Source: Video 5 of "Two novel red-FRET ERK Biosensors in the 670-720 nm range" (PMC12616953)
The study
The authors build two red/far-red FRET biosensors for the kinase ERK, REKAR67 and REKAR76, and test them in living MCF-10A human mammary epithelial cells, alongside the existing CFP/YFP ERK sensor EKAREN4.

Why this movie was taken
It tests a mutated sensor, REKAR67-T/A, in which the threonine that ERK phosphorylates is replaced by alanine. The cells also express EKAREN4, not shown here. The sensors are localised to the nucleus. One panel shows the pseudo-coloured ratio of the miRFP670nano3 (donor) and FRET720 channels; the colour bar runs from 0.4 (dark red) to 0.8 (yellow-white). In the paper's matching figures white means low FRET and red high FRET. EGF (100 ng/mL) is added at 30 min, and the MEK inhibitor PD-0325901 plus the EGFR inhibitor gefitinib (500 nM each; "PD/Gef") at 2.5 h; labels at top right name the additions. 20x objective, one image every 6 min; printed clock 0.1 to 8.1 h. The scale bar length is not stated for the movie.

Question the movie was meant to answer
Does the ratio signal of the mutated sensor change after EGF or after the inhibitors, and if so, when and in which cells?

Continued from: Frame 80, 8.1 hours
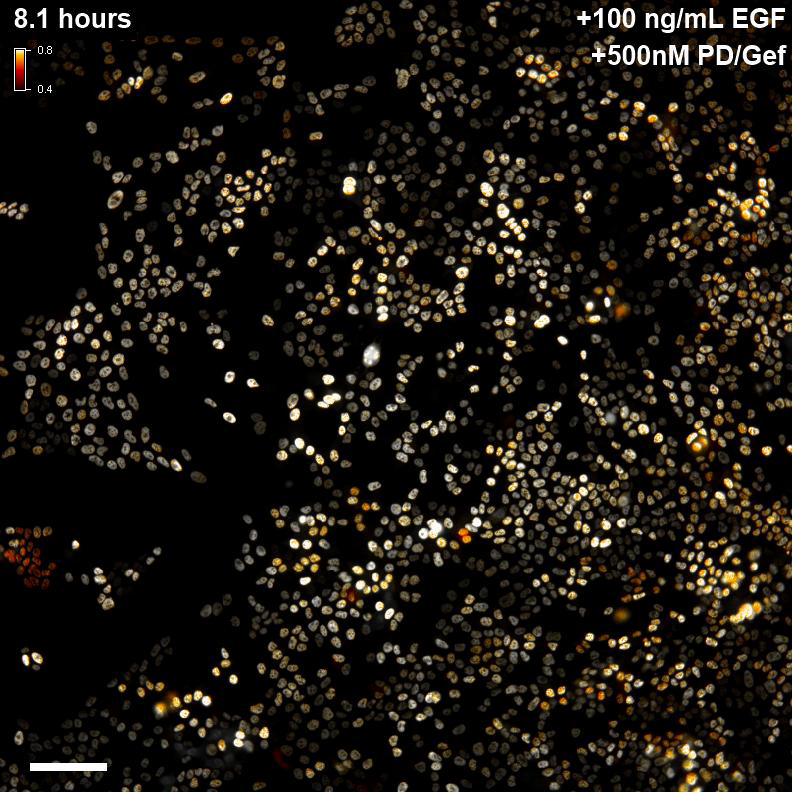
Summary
In MCF-10A epithelium, EGF signals through EGFR, Ras, Raf and MEK to ERK. A working REKAR67 should report nuclear ERK activity by closing on its phosphothreonine, raising FRET and lowering the ratio. Here alanine replaces that threonine.

At baseline (0.1 h) most nuclei read high, with scattered low cells and one low island. After EGF, about nine in ten nuclei rose slightly at 0.7–0.8 h (about 0.007 in ratio), opposite to an ERK response. About half of this faded by 1.0–1.5 h; the rest persisted, without recognisable pulses. PD/Gef, first labelled at 3.1 h, brought another small rise across the sheet, gone by about 3.7 h. Levels then held to 8.1 h.

The cells did respond: nuclei moved more after EGF and slowed after the drugs. Divisions continued throughout, while low-reading blurred bodies, probably loose cells or debris, came and went.

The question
No ERK-like change followed EGF or the inhibitors in any population I could follow. Small changes did occur: brief rises at 0.7–0.8 h and 3.1 h, in all parts of the sheet though smaller on the dense side after EGF, and a lasting rise of about 0.004 that began with EGF and was not reversed by the drugs. The island stayed low throughout.

The companion movies make this a strong negative. EKAREN4 in the same cells switches to high FRET in nearly all nuclei by 0.7 h and returns to baseline by 3.3 h, so ERK went on and off. A working REKAR67 in another field falls by about 0.09 in 98% of nuclei. It too ends about 0.004 above baseline, so the small rise probably does not need the threonine; its cause, perhaps medium, temperature, pH or optics, is unknown. Many nuclei sit near the top of the scale, so changes this small are only approximate, and a vehicle addition would be needed to explain them.

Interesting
First, the low-reading island kept its ratio through both treatments, yet EKAREN4 in the same cells starts near its neighbours' level and responds to both. Its low ratio is therefore not high ERK activity; it may be a clone with altered sensor stoichiometry, truncation or poor biliverdin loading. Adding biliverdin, acceptor bleaching and sequencing the integrated sensor would test this.

Second, cell movement follows ERK. Median nuclear displacement per half hour rises about threefold just after EGF, from 4–5% to 14% of a nuclear diameter, is still 7–8% before the drugs, and is back to baseline by about 4.1 h. In transwell assays MCF-10A cells need EGF to migrate, and MEK inhibition blocks it (PMC1524963). The timing is clear, but no vehicle control is shown; EGF alone, each inhibitor and vehicle would test it.

Third, mitosis continues hours into the inhibitors: cells round up, lose their nuclear outline and split about 30–50 minutes later, at 3.6, 4.2 and 6.4 h among others. They were probably past the stage that needs growth-factor signalling. A cell-cycle marker would test whether entry into S phase stops. The very large central "nucleus" shows two bright lobes when it flattens after EGF (0.7–1.5 h), so it is probably a binucleate or bilobed cell; it does not divide here. A membrane stain with confocal imaging would tell.

